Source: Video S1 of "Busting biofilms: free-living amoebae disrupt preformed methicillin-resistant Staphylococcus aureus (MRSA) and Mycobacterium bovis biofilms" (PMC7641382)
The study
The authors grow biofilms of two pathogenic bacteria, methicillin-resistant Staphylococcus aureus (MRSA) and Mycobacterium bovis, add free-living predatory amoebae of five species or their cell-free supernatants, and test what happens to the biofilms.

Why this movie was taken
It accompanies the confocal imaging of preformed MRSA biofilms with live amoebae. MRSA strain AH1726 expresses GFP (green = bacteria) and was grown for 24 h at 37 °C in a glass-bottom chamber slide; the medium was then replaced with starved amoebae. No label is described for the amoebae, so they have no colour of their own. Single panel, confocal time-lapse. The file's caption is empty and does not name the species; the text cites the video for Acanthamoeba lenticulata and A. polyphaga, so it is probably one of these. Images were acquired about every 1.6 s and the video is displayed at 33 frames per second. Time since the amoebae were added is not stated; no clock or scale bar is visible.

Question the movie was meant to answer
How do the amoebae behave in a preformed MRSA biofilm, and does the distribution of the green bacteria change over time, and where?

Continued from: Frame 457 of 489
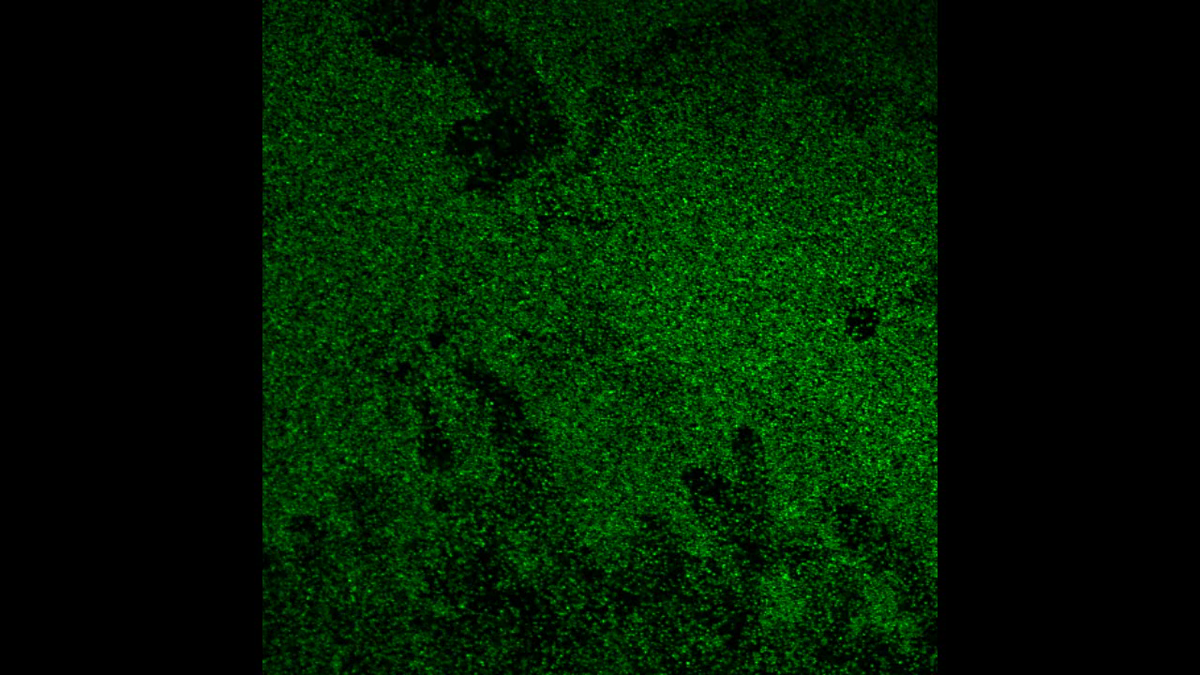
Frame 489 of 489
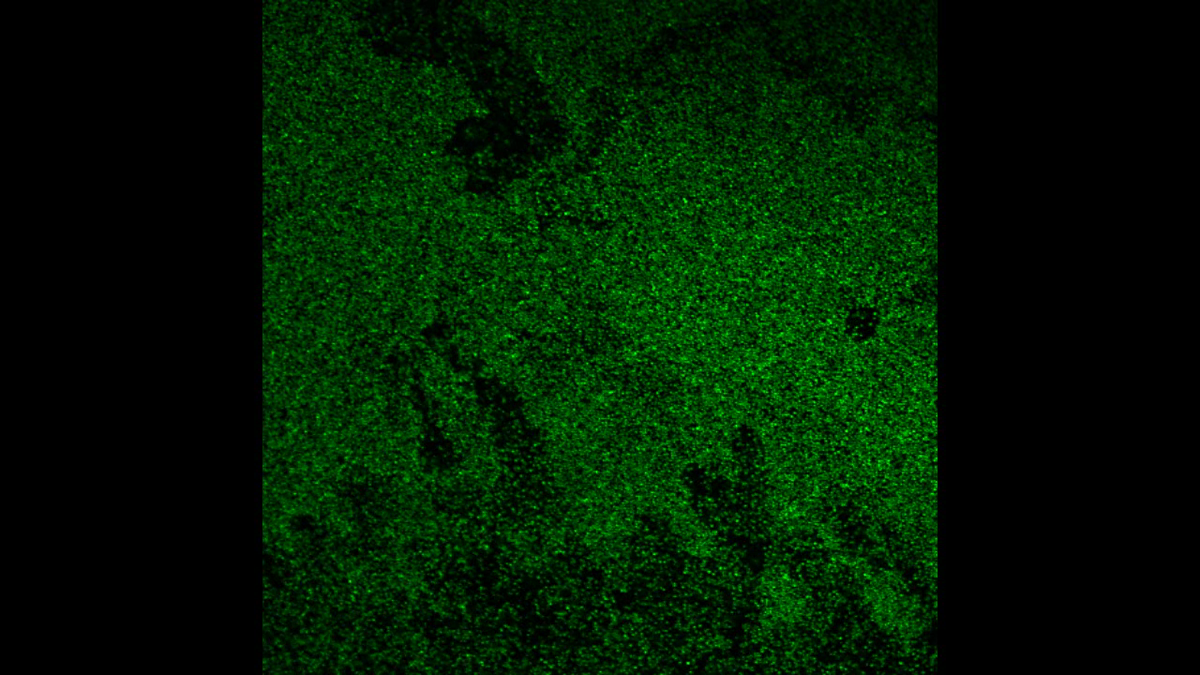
The foremost amoeba now appears linked to the GFP-poor spot ahead of it, which further supports that spot being the tip of its own pseudopod. Over about 51 s, its tapered front pinches into a thin, broken GFP-poor thread from mid-interval, while the spot spreads and gains slightly into the MRSA. Actin probably drives a narrow process between matrix-held cocci, with the blunter body staying behind.

The neighbour regains a long, nearly continuous lawnward projection, and its leading spot gains about a third of a body width. The pair's inner member turns more speckled, and the lane head keeps its reach.

Over the whole movie, about 13 min, the amoebae enter the biofilm by slow local probing, and two neighbours make sustained advances. Where they pass, GFP is reduced and the original pattern of cocci does not come back, even where scattered GFP does, so MRSA is really rearranged there. The open lawn, dense islands and lone gap persist. Engulfment and killing remain unproven, because bacteria carried inside, dragged outside or pushed out of the optical section would look much alike.

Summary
Unlabelled, probably Acanthamoeba, trophozoites push through a GFP-expressing MRSA lawn that is held in place by its matrix. They reshape quickly but travel slowly. At the start, amoebae with internal GFP specks already border a thinned zone. Over the first 6 min they mostly probe and rearrange their contents; the pair's tip cell, the lane-head cell and the near-end cell each gain less than half a body width and then largely stall. From about 6 min the foremost amoeba advances continuously, and from about 8 min its neighbour does too. Both narrow from rounded bodies into thin processes led by a small GFP-poor spot. By 13 min the foremost cell's tip lies almost three body widths beyond its starting edge and the neighbour's more than two. GFP just behind each tip moves forward with it, while cocci ahead stay still until reached. Many rounded silhouettes fade, probably because amoebae change height or move on, and from about 8 min GFP-rich clumps shift within the thinned zone. Actin-driven protrusion and phagocytosis are known from other work; the movie does not show them directly.

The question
The movie answers this partly. The amoebae remain active, and a few enter the biofilm slowly along narrow paths. MRSA distribution does change, but only locally: along the foremost amoeba's path (frames 221 to 489), along its neighbour's (307 to 489), beside the lane head (1, 161, 489) and within the thinned zone, where clumps move (380, 396, 432). On the early part of the foremost path GFP falls to roughly 40% of its starting level. There is no net clearing in 13 min: GFP-poor ground covers about 30% of the field at the start and 27% at the end. Open lawn and dense islands persist. Central-lawn GFP dims by a third by frame 82, regains most of this by 161 and nearly all by 221, partly in single-frame jumps, so the dimming was neither killing nor simple bleaching. The thinned zone and lane predate the movie. No engulfment is resolved, and without a biofilm-only control, killing cannot be claimed.

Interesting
1. Two neighbouring amoebae change from rounded bodies to long, narrow, partly broken paths and advance side by side. Matrix resistance may favour thin pseudopods, or both may follow a weak plane; in Dictyostelium, confinement changes the mode of migration (PMC7849737). I am sure of the shape change and the advance, and unsure of the cause. A membrane dye, three-dimensional imaging and matrix-degrading enzymes would test this.

2. GFP travels with the advancing tips, and where it returns behind them the original pattern of cocci does not. The biofilm therefore does not simply spring back; amoebae probably carry bacteria inside or drag them along. I am fairly sure of the movement and unsure whether it means uptake. Z-stacks, a viability dye and a pH-sensitive bacterial reporter would separate dragging, survival and uptake.

3. The lone gap in intact lawn keeps its outline and every internal speck for all 13 min. It could be a cyst, a dormant or dead amoeba, or an original hole. I am confident that it is static and unsure of its identity. Transmitted light and a cellulose stain such as calcofluor white, which marks cyst walls, would tell.

